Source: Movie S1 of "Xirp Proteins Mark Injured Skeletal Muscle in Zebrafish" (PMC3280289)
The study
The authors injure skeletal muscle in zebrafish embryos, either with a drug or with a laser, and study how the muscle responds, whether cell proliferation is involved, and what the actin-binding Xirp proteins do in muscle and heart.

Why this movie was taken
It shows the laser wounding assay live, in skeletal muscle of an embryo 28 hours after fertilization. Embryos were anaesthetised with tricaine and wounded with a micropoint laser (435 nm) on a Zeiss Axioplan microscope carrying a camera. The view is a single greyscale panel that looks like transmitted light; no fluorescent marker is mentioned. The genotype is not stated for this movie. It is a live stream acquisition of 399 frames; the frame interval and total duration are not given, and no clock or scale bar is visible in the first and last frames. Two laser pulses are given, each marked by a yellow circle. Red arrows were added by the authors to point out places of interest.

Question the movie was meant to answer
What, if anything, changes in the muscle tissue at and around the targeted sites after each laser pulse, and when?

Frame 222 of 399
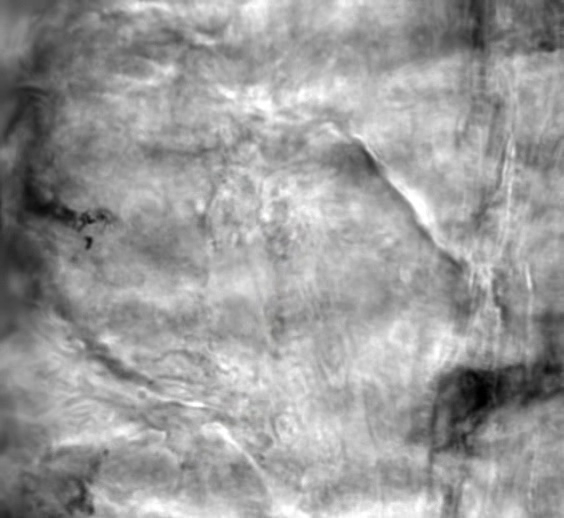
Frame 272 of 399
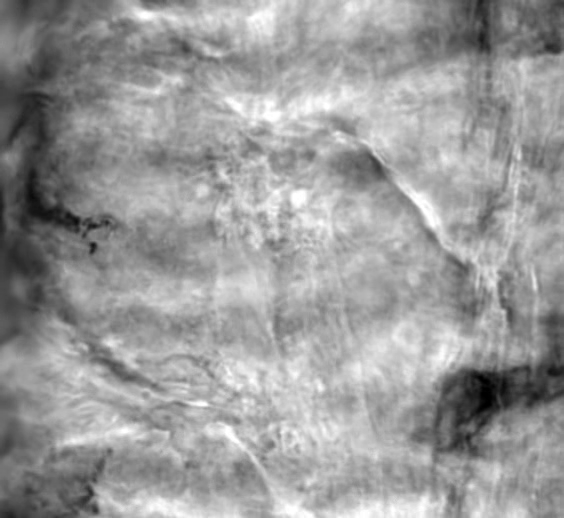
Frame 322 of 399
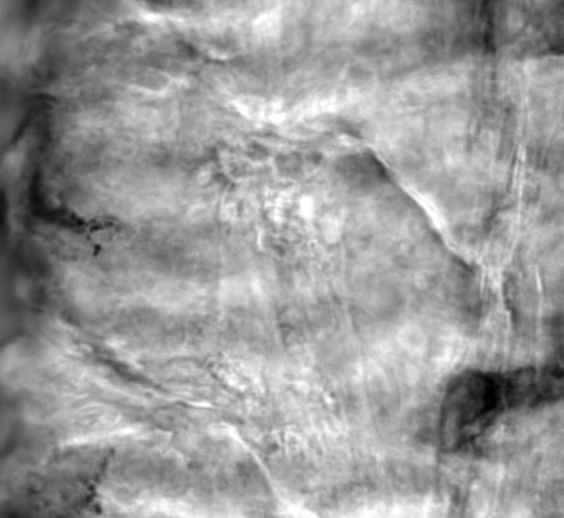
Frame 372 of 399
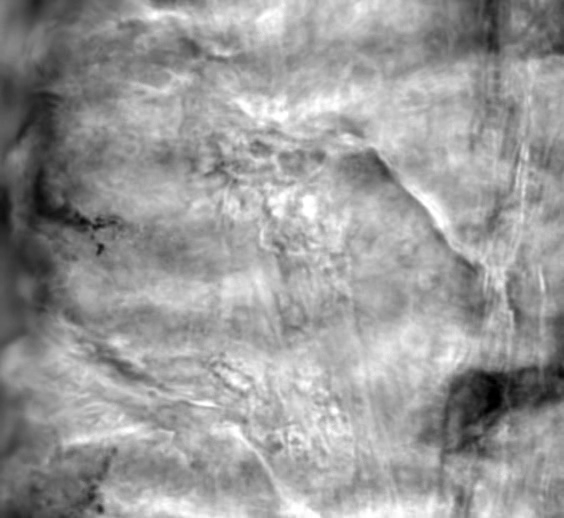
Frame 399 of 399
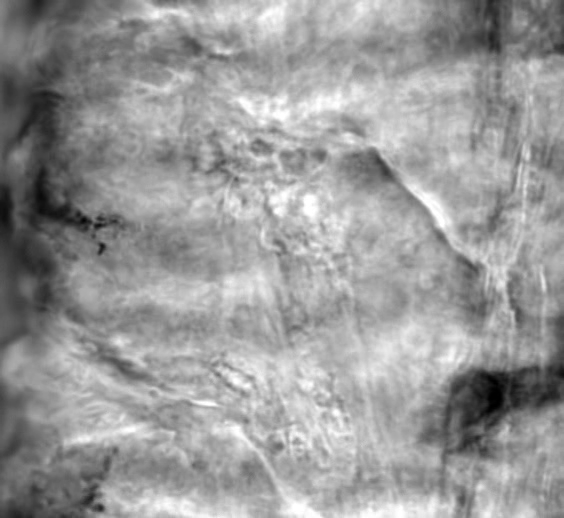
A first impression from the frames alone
Damage may spread sideways from fibre to fibre toward the midline, long after the pulses. Seen: early on, one main longitudinal line runs through the target. From about frame 262 to 319 further near-parallel lines appear nearer the midline and lengthen, while the debris patches at both septa extend the same way. The zone widens by more than the small midline-ward drift of the pigment and septal junction seems to explain. Inference: neighbouring fibres may be recruited into injury by calcium, load transfer, or released proteases or ATP; gap-junction coupling between embryonic fibres is another possible route. Alternatively, fibres already hit show their damage late, or intact fibre edges come into focus. The matching widening at two distant ends is what makes secondary spread worth testing.

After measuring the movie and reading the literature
Muscle damage widens late, in both sideways directions
In one movie of laser-hit fish embryo muscle, rough-looking damage keeps widening late and tissue beside the target slides lengthwise, but an orderly fibre-to-fibre spread is not established, and the authors' legend already says neighbouring cells change.

The decisive test, labelling single fibres to ask whether neighbours were intact when the laser fired, cannot be run on this greyscale movie. Tests of order that could be run came out mixed, mostly against a fibre-to-fibre wave.

When a muscle fibre in a fish embryo is cut, its contractile material pulls back toward the two septa that anchor it. The first reader proposed that damage then spreads toward the midline at both ends.

The late widening is real in this one segment. The tissue drifts 18-34 pixels midline-ward between frames 119 and 399; once that is removed, raised texture still extends outward in 2 of 2 patches. It is not only midline-ward: at the lower septum one edge advances 63 pixels and the opposite edge 28. Nearby unwounded muscle gains no comparable texture.

Order is weaker. Only 1 of 2 patches, the lower, shows onset moving outward on both sides, and this holds over nine combinations of registration and cut-off. It loosens if the measured band is moved up 20 pixels. The upper patch appears mostly together around frames 171-205, does not widen at a relative threshold, and has no clear order. The new middle lines are unordered too: the farthest brightens before a nearer one.

Tissue next to the target slides toward the lower septum while tissue on its midline side slides the opposite way. The velocity measurement recovers synthetic shifts of this size. Intact edges simply coming into focus should not slide. But the sliding peaks earlier farther from the target (frame 221 at x=360, 327 at x=320), the reverse of an outward wave, and it fades smoothly into the flank, as shear would.

I therefore favour several fibres, stressed or hit by the two pulses, failing with different delays, with some dragging of neighbours. The ring and bright spot at the pulses, the tissue's large movement and slight early sliding fit this. That the strips are separate fibres is inferred. Calcium, ATP, gap junctions and proteases are untested.

The nearest known result is the source paper: its legend says 'changes also occur within neighboring cells', and Figure 5 shows the injury marker in direct neighbours. Neighbour responses to a killed cell are also known in cultured heart cells. What is left is a modest measurement, from one movie without a time scale: two-way late widening at one septum and opposite sliding of adjacent tissue.

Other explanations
(1) Delayed failure of several directly hit fibres (leading, about 50%). For: two pulses, ring at frame 31, bright spot at 65; most of the upper patch appears within about frames 171-205; midline-side strips already slide slightly at frame 131; sliding timing is not outward. Against: lower patch has ordered onset on both sides.
(2) Recruitment of unhurt neighbours one after another, about 15-20%. For: lower patch order. Against: upper patch, middle lines and sliding order.
(3) Load shift or shear dragging intact neighbours, about 20% as main cause. For: sliding grades smoothly from x=340 to x=405. Against: new granular debris at both septa is more than displacement.
(4) Sideways flow of debris from retracted stumps, about 10% as main cause. For: laterally drifting streaks in the lower registered kymograph. Against: lengthwise motion in the middle too.
(5) Focus change revealing intact edges: about 10% for the patches, about 30% for some middle lines (separate from the percentages above). Flanks do not gain texture and features move lengthwise; depth itself was not measured.
(6) Drift alone or splices: drift excluded by registration; no abrupt frame jump after about frame 70.

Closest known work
Nearest: PMC3280289 (source; opened): the same movie, whose legend states neighbour changes, and Fig. 5B with Xirp1 in direct neighbours. Left as new: only the measured late two-way widening at the lower septum and the opposite lengthwise sliding, in one segment.
PMC7771078 (passages opened): killing one cultured cardiomyocyte raises calcium in connected neighbours, with Cx43, and some cells later retract. Same bystander idea; different cell type, culture, no septal debris.
PMC5031802 (passages opened): laser lesions of single zebrafish myofibres, over 4 um leading to phagocytosis of the whole fibre; the passages read do not treat sideways spread.
PMC4920144 (passages opened): needle and incision wounds in larval muscle over hours to days.
PMC6858319 (opened, search words not found). PMC10831942 search result only.

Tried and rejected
Registration by integer template steps under-corrected drift; replaced by sub-pixel tracking. A fixed threshold can mimic a moving edge as a blob brightens, so half-rise times and a relative threshold were added. Robustness to cut-off, registration side, column width and band position, plus a synthetic velocity control, in a check. My earlier reading that sliding might mark successive outward recruitment was dropped because farther strips slide earlier. A near-10-frame periodicity could be video coding and was not used as a clock, so no real speed is given. Searches for spreading fibre injury found no direct match.

